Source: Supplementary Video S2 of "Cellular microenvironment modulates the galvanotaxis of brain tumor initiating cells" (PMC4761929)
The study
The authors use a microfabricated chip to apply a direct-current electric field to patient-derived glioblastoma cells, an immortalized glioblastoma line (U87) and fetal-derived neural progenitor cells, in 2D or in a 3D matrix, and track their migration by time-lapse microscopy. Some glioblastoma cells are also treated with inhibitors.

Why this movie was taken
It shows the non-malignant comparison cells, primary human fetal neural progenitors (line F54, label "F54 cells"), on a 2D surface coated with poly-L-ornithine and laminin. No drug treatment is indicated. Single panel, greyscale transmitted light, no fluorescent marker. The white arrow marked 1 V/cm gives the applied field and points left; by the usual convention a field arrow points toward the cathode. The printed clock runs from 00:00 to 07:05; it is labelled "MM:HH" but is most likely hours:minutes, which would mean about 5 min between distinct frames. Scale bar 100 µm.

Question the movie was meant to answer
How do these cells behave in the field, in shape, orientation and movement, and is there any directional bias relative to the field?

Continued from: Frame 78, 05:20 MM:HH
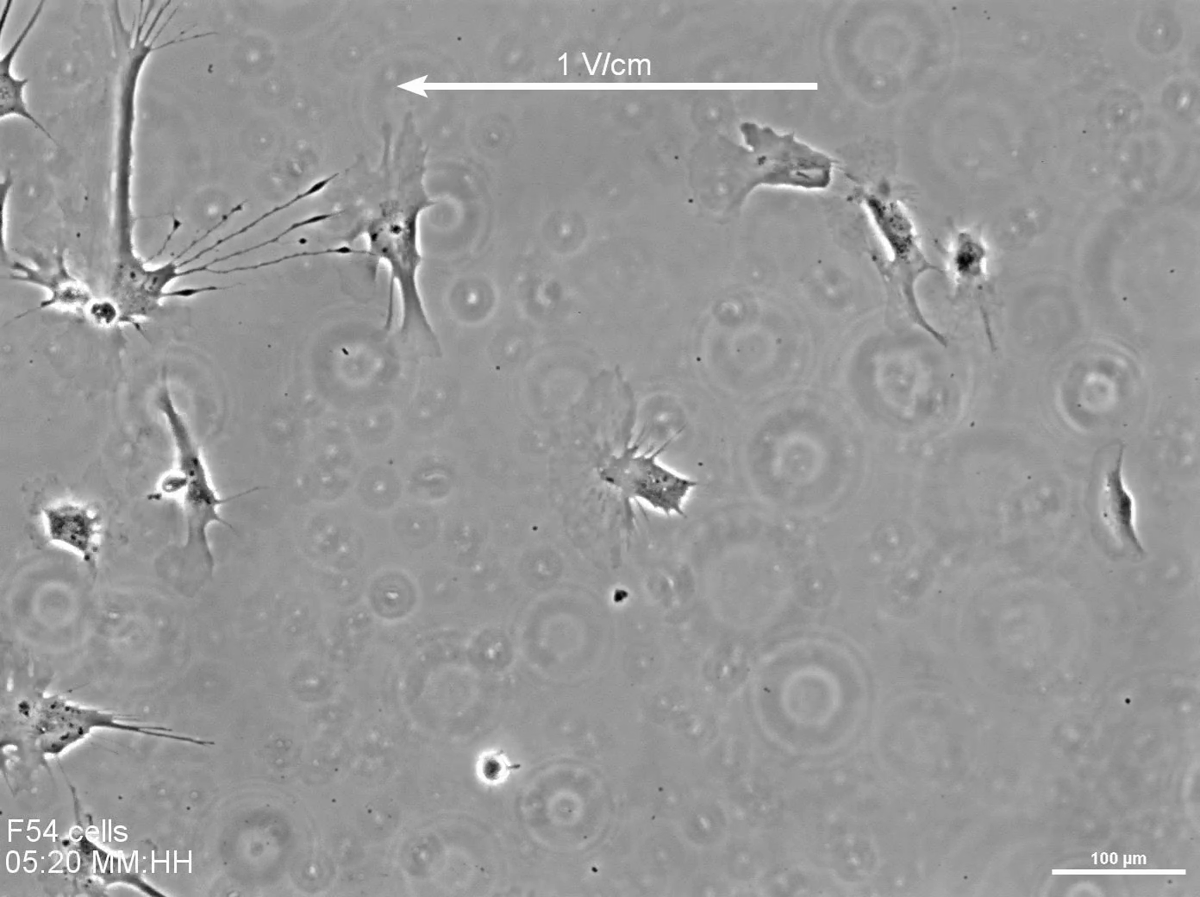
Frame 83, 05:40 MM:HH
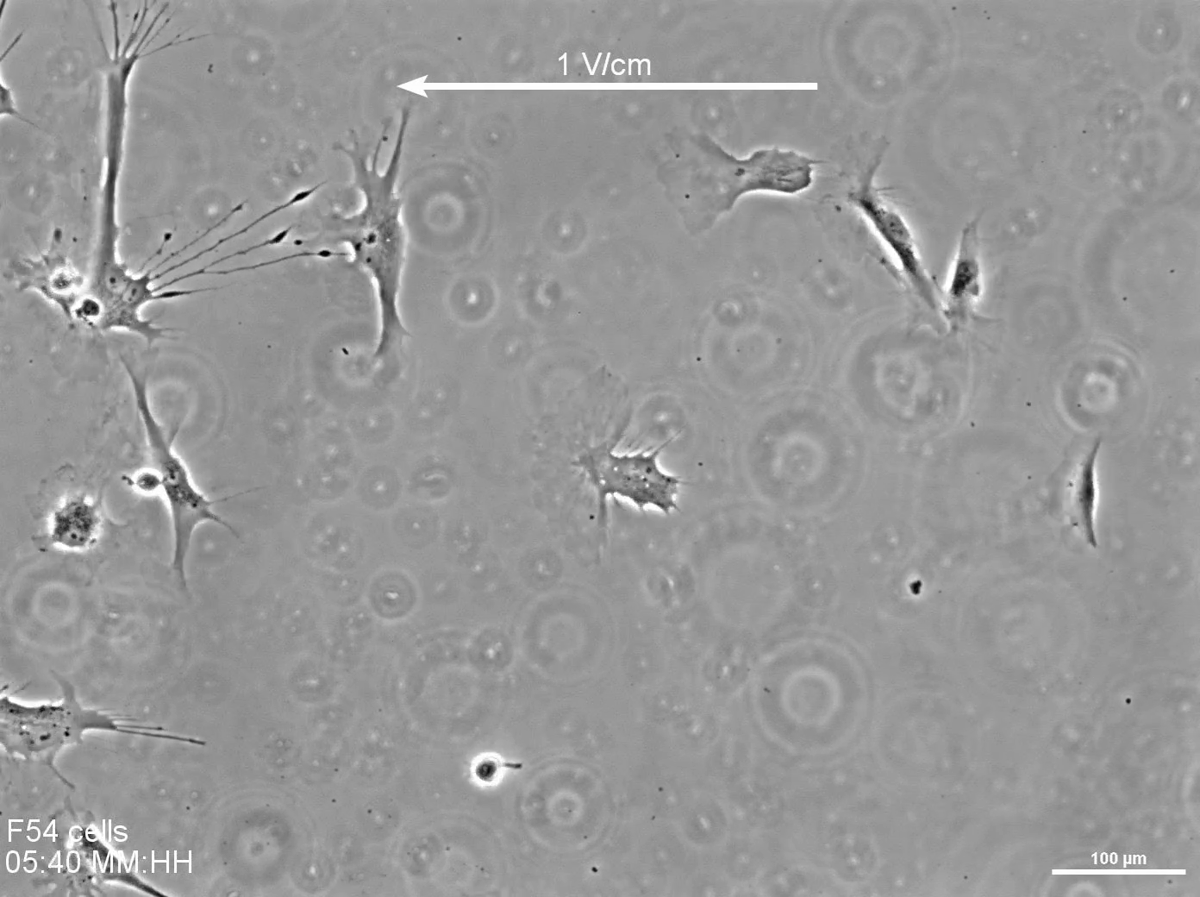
The newcomer keeps travelling cathodally, about 25 µm again, while its crescent straightens into a thin spindle and its lamella becomes harder to see. It still lies across the field, so elongation axis and travel direction remain separable.

The largest cell's rear anchors are now giving way together, though unevenly. One long spike's bulb slips nearly 30 µm, fastest around 05:25–05:30, while two others creep about 15 µm, keeping pace with the body. This suggests laminin adhesions sliding or turning over under tension. The cell also spreads a new process toward the anode.

The central cell's upper process lengthens by about 50 µm within roughly 10 min, reaches the largest cell, then shortens slightly. That is fast for new protrusion; a thin existing lamella may have condensed.

The upper cluster's leader extends its fan about 20 µm cathodally, whereas the two cells behind elongate and touch at their lower ends. The upper neighbour advances nearly 15 µm. A loose particle drifts over 200 µm anodally, again arguing against passive drag.

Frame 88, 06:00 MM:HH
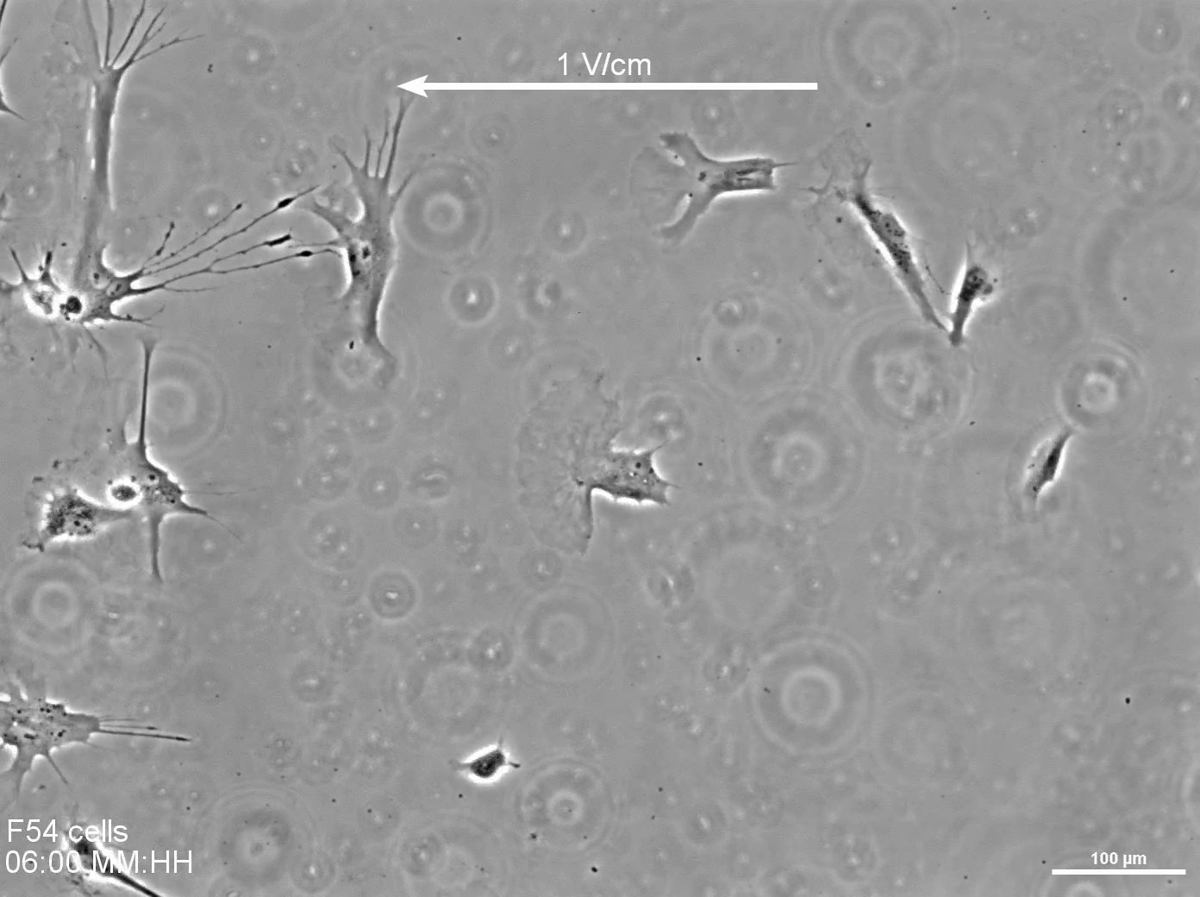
Spreading now reaches the isolated rounded cell. In about the last 10 min it elongates into a short spindle with thin processes at both ends, though its bright edge shows that the body is still thick. Such active shape change probably reflects new integrin–laminin adhesion by a living cell, still limited to a few points. It has barely travelled, so elongation precedes any directional response.

The newcomer advances about 25–30 µm cathodally, near 1.5 µm/min, as its spindle shortens and tilts. The upper cluster's leader moves about 20–25 µm, its fan condensing into two arms with thin lamella between them; its rear follows, opening a gap behind it. The dark-centred cell instead shifts about 10 µm anodally and draws in its upper process while its lower end stays with its neighbour, so the bias remains uneven.

The central cell's upper process swings away from the largest cell within 5 min, then thins into a taut-looking strand as the body moves cathodally, suggesting tension against its tip. The edge cell, which had crept in from the cathode side, sends a process anodally that meets the central cell coming the other way, while its own body stays put. The largest cell's bulbs slip only about 5 µm.

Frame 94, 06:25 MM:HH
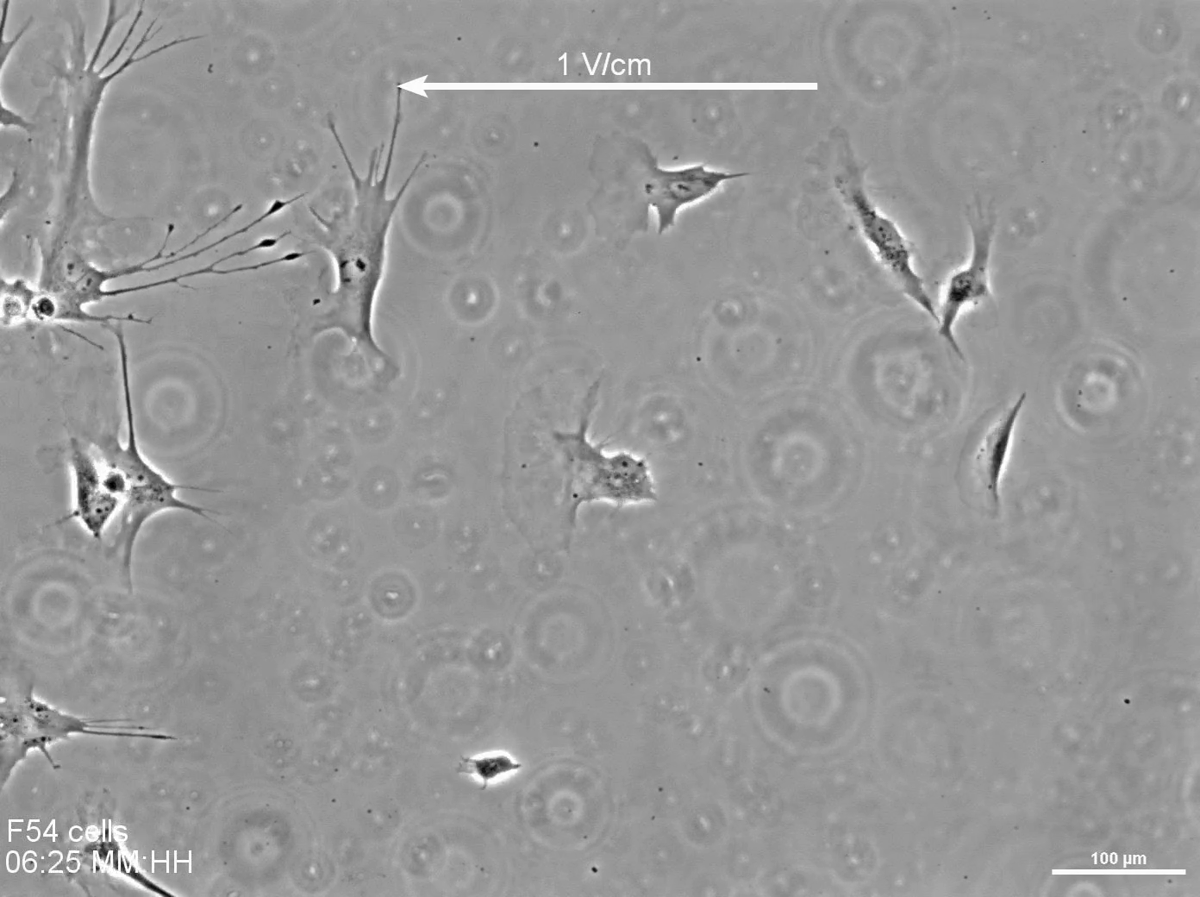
Front and rear stay coupled in the fastest cells. The newcomer advances about 35 µm cathodally, near 1.5 µm/min, while lengthening into a thin crescent across the field behind a faint lamella, so broadside travel persists. The upper cluster's leader gains about 30 µm: its upper arm merges into a broad cathodal sheet, while its lower arm persists, then shortens sharply in the last 5 min. Probably one protrusion wins as adhesion under the other fails.

The edge cell, now in contact with the central cell, does the reverse. It withdraws its cathodal edge and pulls about 10–20 µm obliquely anodally against its neighbour, suggesting that contact and contraction add to its anodal tendency and outweigh the field locally. The central cell still edges cathodally, by less than 10 µm, and its upper process's tip slides about 20 µm with it, so that tip is not firmly anchored.

The largest cell advances about 20 µm while its bulbs slip only 10 µm, restretching the spikes. The dark-centred cell regrows an upper process across the field. The elongated isolated cell still barely travels.

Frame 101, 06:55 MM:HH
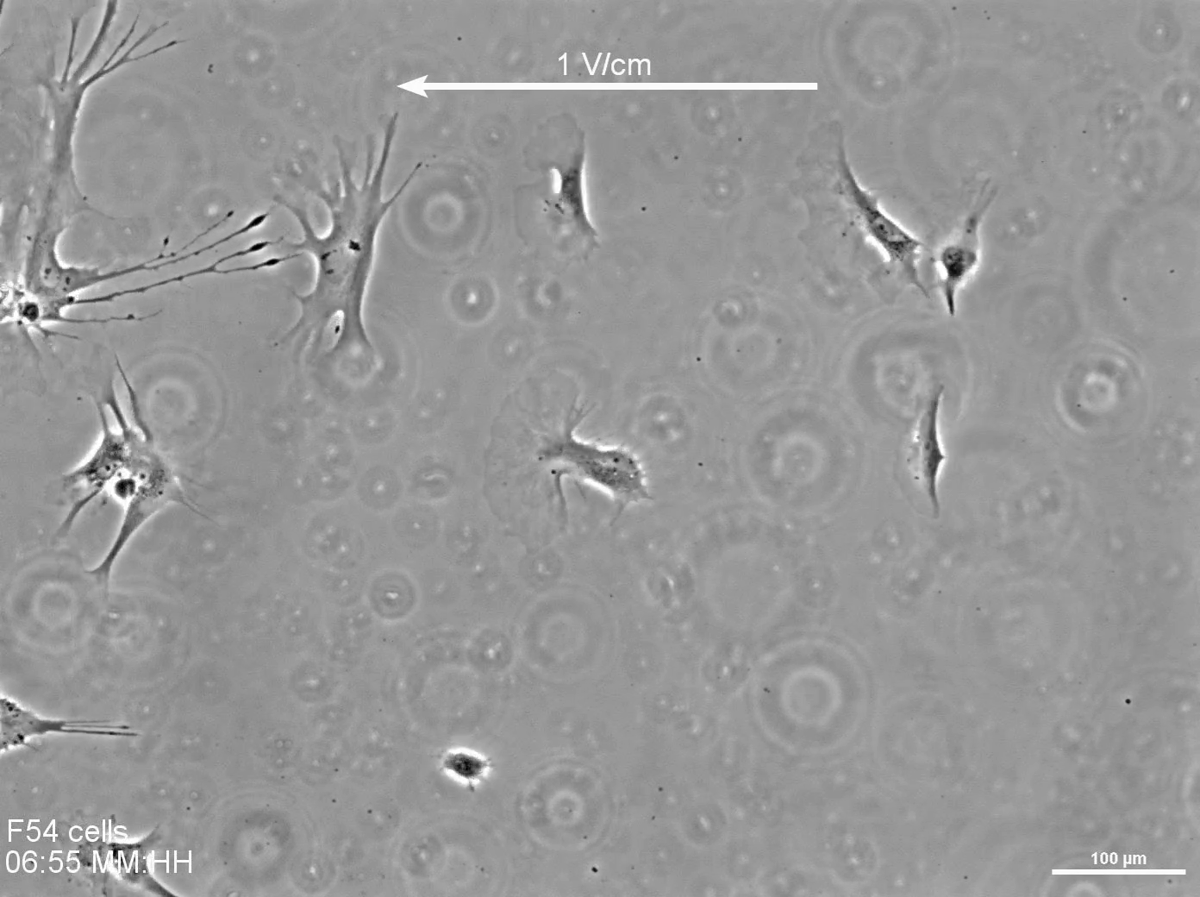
Rear release turns the upper cluster's leader into the fastest crawler yet. Its anode-side tail shortens into a compact rear within about 15 min while the body advances roughly 80 µm in 30 min, above 2.5 µm/min. Its cathodal edge gains only about half as much, so the body catches up with its lamella and turns across the field. Probably tail detachment removed the main drag and myosin pulled the body into the existing front. The newcomer, also broadside, advances about 50 µm.

The central cell, by contrast, stops: pressed against the edge cell, its body gains no further ground toward the cathode and its upper process shortens. The edge cell sends fresh processes cathodally and across the field, but its body does not follow them. Two cells that had approached from opposite sides now hold each other in place, so contact can cancel the bias.

The second cluster cell spreads a cathodal lamella as its contact with the dark-centred cell narrows; the latter extends its lower process, then withdraws it by about 30 µm in the last 5 min.

The isolated cell finally moves about 20 µm cathodally, mostly in the last 10–15 min as it shortens, so its adhesion looks weak. The upper neighbour sprouts several cathodal processes with little body movement.

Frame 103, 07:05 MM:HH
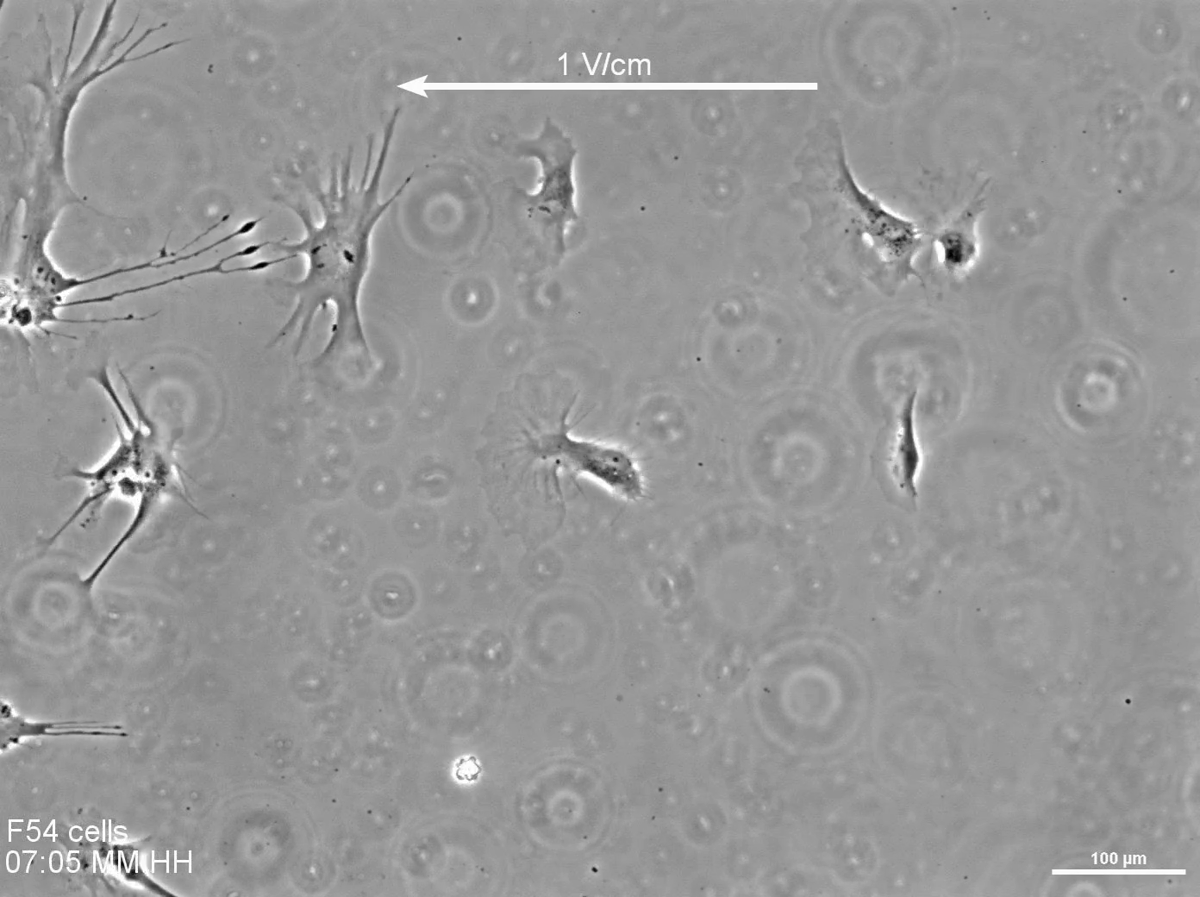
The isolated cell abruptly abandons spreading. Within about 5 min it rounds into a phase-bright sphere ringed by small blebs and stays that way without moving on. Cortical contraction probably overpowers its few laminin adhesions, the blebs marking membrane lifting from the actin cortex. Apoptosis onset, detachment or mitotic entry could each look like this, so its viability is open.

Most of its neighbours keep crawling. The newcomer advances nearly 20 µm cathodally, still broadside. The upper cluster's leader moves about 10–15 µm, turning lobed as the body spreads into its front. The dark-centred cell finishes withdrawing its lower process and fans a thin lamella upward, tied to its neighbour by a narrow bridge. The largest cell's bulbs slip under 10 µm. The central and edge cells stay locked together, only their processes lengthening.

Overall, these progenitors show a clear but uneven cathodal bias, often travelling across their long axis. Adult subependymal neural precursors likewise go to the cathode in a field and move randomly without one (PMC3166127), but a no-field control of these cells would be needed to attribute the bias firmly to the field.

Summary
F54 progenitors crawl by pushing thin lamellae over laminin, pulling the body forward and releasing the rear, presumably through actin assembly, integrin adhesion and myosin contraction. At 00:00 they were mostly multipolar with no shared axis. By 00:40 several bodies had shifted toward the cathode, and from 01:25 to 02:20 more cells built cathodal lamellae and narrowed or released their anode-side tails.

Rear release often accompanied faster or freer advance. The largest cell's spikes slipped one at a time, the central cell drew in its anode-side process between 04:40 and 05:00, and the upper cluster's leader surged above 2.5 µm/min by 06:55 as its tail shortened. By 07:05 most of the well-spread cells trackable from the start had moved about 160–310 µm cathodally, averaging roughly 0.4–0.7 µm/min if the clock is hours:minutes. The two cells behind the leader gained only about 35–55 µm. The largest and central cells each also carried a small rounded body, probably debris or a dead cell, more than 200 µm cathodally. The isolated rounded cell elongated around 06:00, then rounded up and blebbed by 07:05.

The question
The cells show a clear cathodal bias in movement. Comparing 00:00, 04:00 and 07:05, nearly every spread cell ends nearer the cathode, while two larger loose bodies drifted anodally, arguing against passive drag. A companion movie of GBM612 glioblastoma cells uses the same arrow with its head labelled cathode, and there most moving cells shift toward the anode, so the direction belongs to the cell type rather than to the chamber. Broad lamellae often face the cathode, with spikes or tapered rears trailing (lower anode-side cell, 04:00–07:05). Orientation is not uniform: the newcomer and, for long periods, the central cell travel across their long axis (02:20, 05:20). The main exception is the edge cell, which crept about 60 µm anodally between 03:05 and 06:25 until it pressed against the central cell. The movie answers direction, shape and orientation clearly for these few cells, but causation only partly, lacking no-field and field-reversal controls.

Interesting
First, the largest cell's anode-side spikes stretched into beaded strands well over 100 µm long, meeting the upper neighbour's lamella as early as 01:25. Persistent adhesion is likely; the beads could be membrane pearling under tension or trapped cytoplasm (uncertain). Image tagged paxillin, actin and tubulin, sever strands by laser, and vary laminin density.

Second, broadside travel suggests the field biases actin along a cell's flank without rotating its long axis. The largest cell does this too with its upper process, which lies across the field, over 100 µm long, and sweeps cathodally with the body. The movement is clear, the mechanism a guess. Track F-actin, a PI3K-product reporter and centrosome position, then reverse the field.

Third, contact may restrain the response. The upper cluster's leader averaged about 0.3 µm/min until 04:00, then over 1 µm/min as it separated, while the cells behind lagged. The central cell gained about 35 µm between 05:20 and 06:25, then stopped once locked against the edge cell. Confidence is low: these are two cases, and intrinsic differences or tail release could explain them. Compare single and paired cells in the same field, cut contacts by laser, or block cadherin adhesion.

